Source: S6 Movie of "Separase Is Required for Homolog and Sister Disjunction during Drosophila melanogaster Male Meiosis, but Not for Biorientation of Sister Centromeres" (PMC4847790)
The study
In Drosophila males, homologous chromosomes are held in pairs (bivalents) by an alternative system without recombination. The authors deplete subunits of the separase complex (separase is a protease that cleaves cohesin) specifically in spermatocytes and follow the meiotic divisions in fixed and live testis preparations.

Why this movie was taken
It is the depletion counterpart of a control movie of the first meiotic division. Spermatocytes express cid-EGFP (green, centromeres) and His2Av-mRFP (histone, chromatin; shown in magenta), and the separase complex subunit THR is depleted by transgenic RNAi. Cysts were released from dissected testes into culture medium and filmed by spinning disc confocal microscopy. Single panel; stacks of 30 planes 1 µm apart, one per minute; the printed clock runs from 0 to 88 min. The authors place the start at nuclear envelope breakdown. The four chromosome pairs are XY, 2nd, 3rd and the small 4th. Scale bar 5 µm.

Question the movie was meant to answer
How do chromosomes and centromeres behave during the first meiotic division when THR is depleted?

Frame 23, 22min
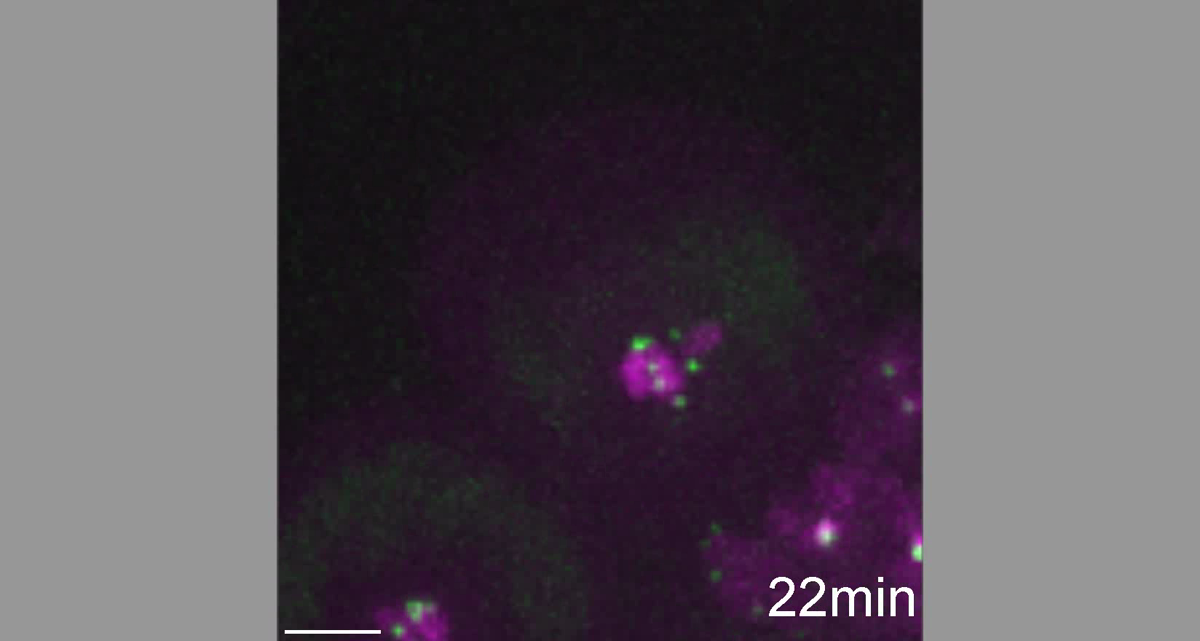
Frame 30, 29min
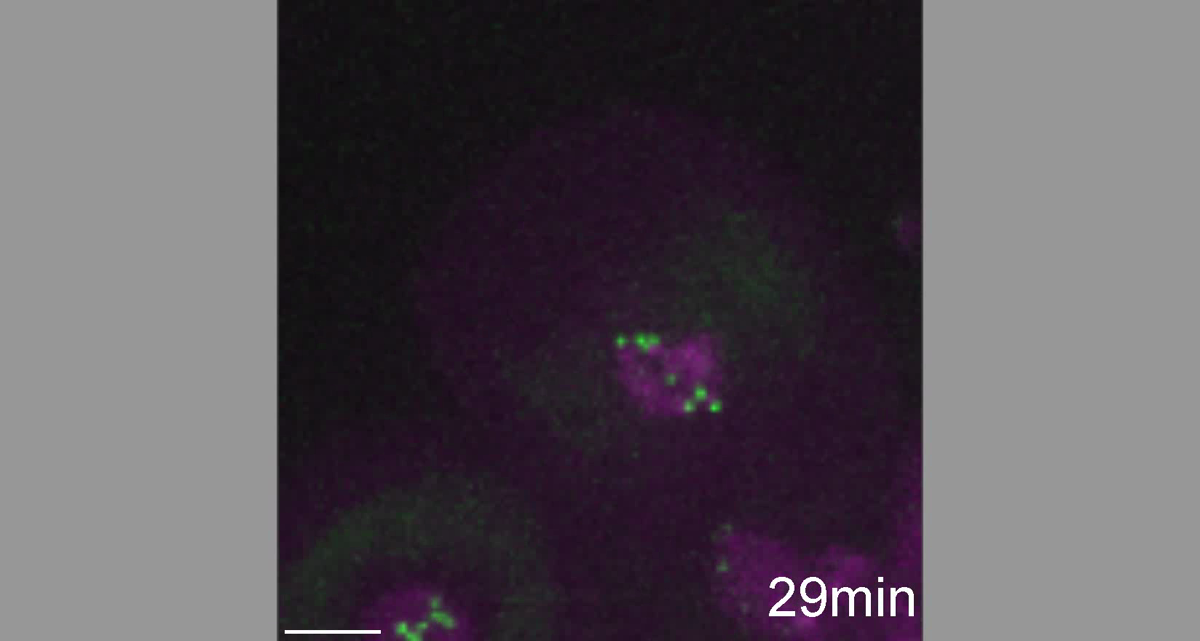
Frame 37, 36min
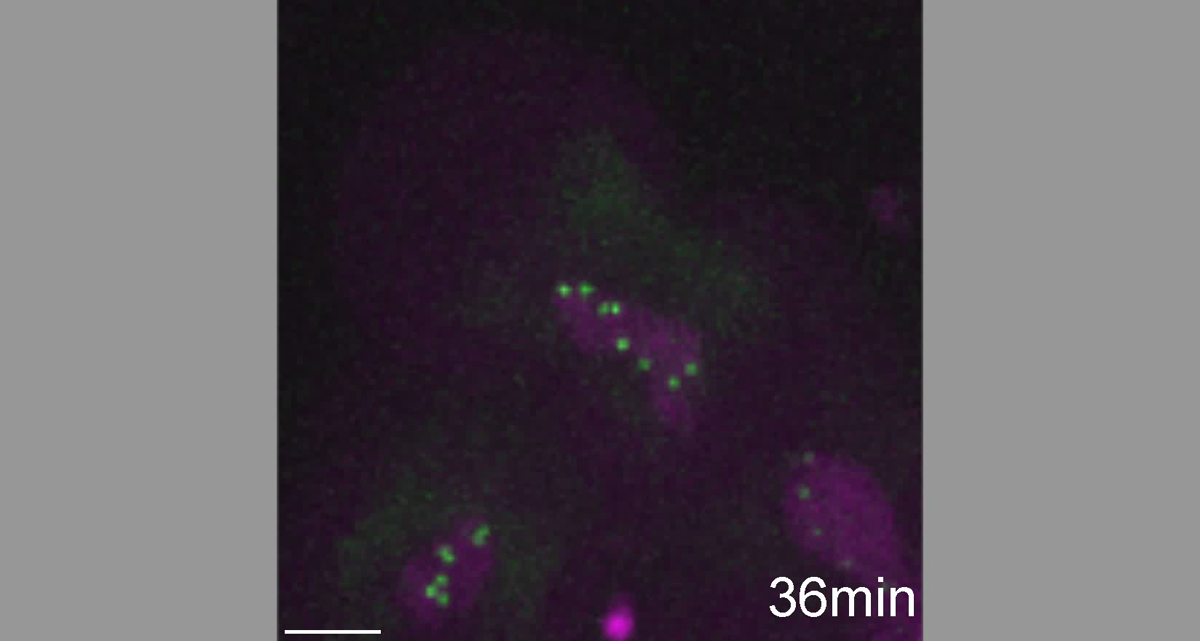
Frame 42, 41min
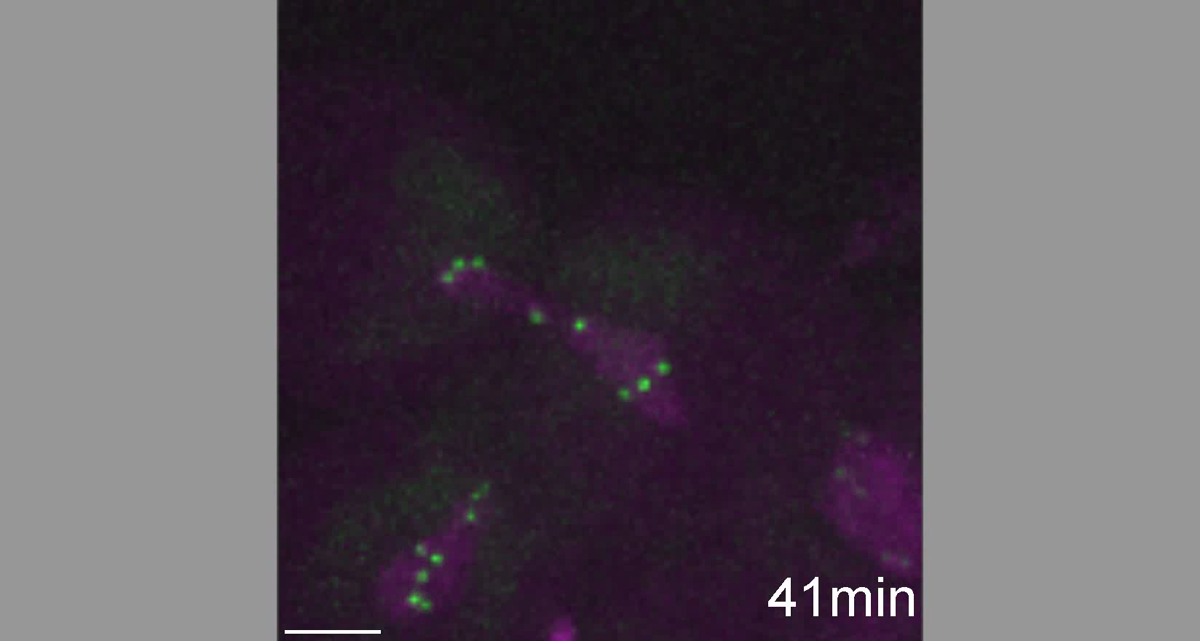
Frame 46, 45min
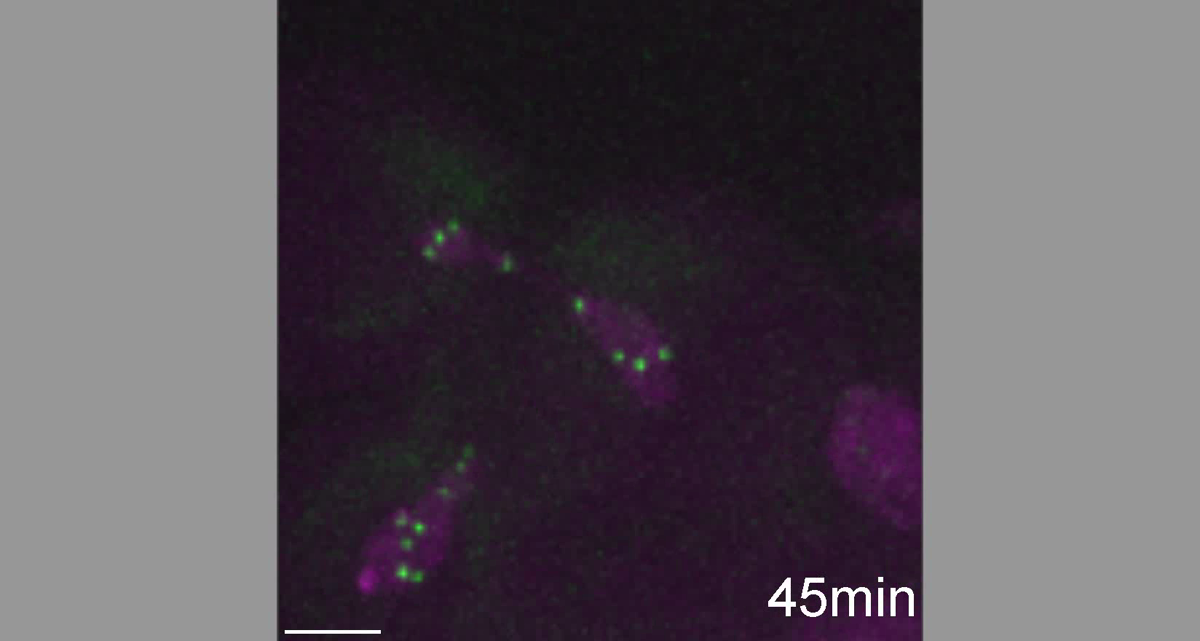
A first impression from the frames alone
Centromere caps come apart before the furrow closes: inner centromeres fall back toward the middle, then two of them re-sort to opposite sides. At 29-30 min the centromeres form two caps with about one in the middle. By 32-37 min they are strung along the chromatin, with about five nearer one end and three nearer the other at 37 min. By 40 min the pattern is three, two close together in the bridge, and three. Inference: kinetochore fibres may lose grip or tension at exit from division, so linked chromatin recoils inward. The later 4:4 outcome would then be set partly by the furrow or the moving daughters, so the final centromere count may not report the original biorientation. Crowding makes individual tracks uncertain.

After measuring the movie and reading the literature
Joined chromosomes spring back, then centromeres change sides
In one fly spermatocyte lacking working separase, paired chromosomes that could not come apart were pulled towards both ends of the cell, sprang back slightly, and were then drawn into two daughters in such a way that at least one centromere probably finished on the opposite side from where it began.

The decisive tests, 3D tracks of a marked bivalent and centromeres with microtubules in one cell, cannot be run on these movies. What follows rests on one tracked cell.

Without separase activity, the paired chromosomes of a fly spermatocyte attach to both poles but cannot let go of each other. The first reader saw centromeres that had gathered into two caps fall back, and two of them later part to opposite sides. The pixels bear this out. Eight spots can be fitted in every tracked frame. At 28-30 min there are four above, three below and a dim one between. By 33-36 min the caps have come apart, at 38-39 min the pattern is three, two, three, and from 40 min four and four.

The centromere array shortens before it lengthens: the widest spacing falls from 6.36 to 5.66 um, then grows to 12.9 um. Tilt could mimic this, and chromatin length in the same cell rises instead, although it is decondensing. In a depleted cell with labelled microtubules, chromatin stretches to 9.9 um, shrinks to 8.2 um and lengthens again, while polar fibres fade. A second cell there looks alike and a third shows no clear recoil. The one control cell shows none; its late spot joins its own side.

The final four-and-four is probably not the original one. In frames 37-40 the bridge spot nearer the upper pole ends in the lower daughter and the one behind it in the upper daughter. Across five motion models, the history without exchange has weight 0 to 0.07. Those frames are well linked; frames 34-37, where spots merge, are not. The spot that goes up is usually assigned to the lower cap, but the middle spot is not excluded (weight up to 0.50). I give an exchange in this cell 75%, and cannot say whether the two are homologs.

The cause is untested. Loss of kinetochore-fibre tension followed by squeezing fits, but no movie labels both parts, and furrow, elongation and remaining attachments are not separated.

The paper pictures what appears to be this cell in S7 Fig, says unseparated chromosomes are squeezed apart by the furrow, and finds X and Y together in 38% of depleted telophases, with the other 62% on opposite sides. Loss of orientation is thus an expected endpoint. Left as new is the sequence in one cell and the caution that a 4:4 count may hide an exchange. Recoil of linked anaphase chromosomes is known elsewhere (abstracts only), so this is a new case of a known kind.

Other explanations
1) Tilt: rotation toward the optical axis could shorten the array at frames 29-33. It cannot place an upper-cap centromere in the other daughter, and an S2 cell shortens similarly, but without 3D data it stays open: 25% for all of the shortening.
2) Linking error, no exchange: needs at least two mis-links in frames 34-37; model weight 0-0.07, raised to 25% for 3D motion not modelled.
3) M was merotelic from the start (between the caps already at frames 28-29) and M, not E, went up. Weight for M going up 0.02-0.50 depending on model, so not excluded. It still leaves an upper-cap spot ending below. 30% as a contributing cause.
4) Active reorientation with kinetochores still pulling: fits the passing at frames 38-40; fading polar fibres in S2 argue against. 20%.
5) General spindle damage: aligned metaphase plates and normal timing in S7 Fig argue against. 5%.

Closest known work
Nearest opened: PMC4847790 (source; opened, passages): same experiment, pictures caps and final counts, XXYY endpoint, squeezing by the furrow. Left as new: frame-by-frame shortening and probable exchange of sides in one cell.
PMC7529252 (opened, passages): THR depletion or non-cleavable UNO gives massive anaphase I bridges often cut by cytokinesis; 4:4 to 8:0 centromere counts for uno genotypes; passages read do not follow collapsing caps.
PMC7529219 (opened, short version only, no match).
PMC3969274 (opened, passages): checkpoint and Cdk1 at anaphase in mouse oocytes; about tension loss, no such re-sorting in passages read.
PMC10003635 (opened, passages): review, nothing matching.
PMC2938479 (abstract only): linked yeast chromatids stretch and recoil in anaphase; there recoil completes separation.
PMC8218814 (abstract only): crane-fly chromosomes move backward at the end of anaphase by tethers under Calyculin A.
PMC7101234 (abstract only): lagging X in C. elegans males resolved by tug of war with kinetochores attached.

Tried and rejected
Naming each upper spot: B, C, D swap between models. Brightness as identity tag: weak, large frame-to-frame fluctuation. Chromatin length in S6 as a recoil test: came out against, the length rises through frames 28-34; decondensation confounds it. Automatic counts in the neighbour: 5-8 per frame because of crowding and the frame edge, so only used with images. S4: one MNM dot, no centromeres; chromatin recoil not measured there. S8 begins after meiosis I.

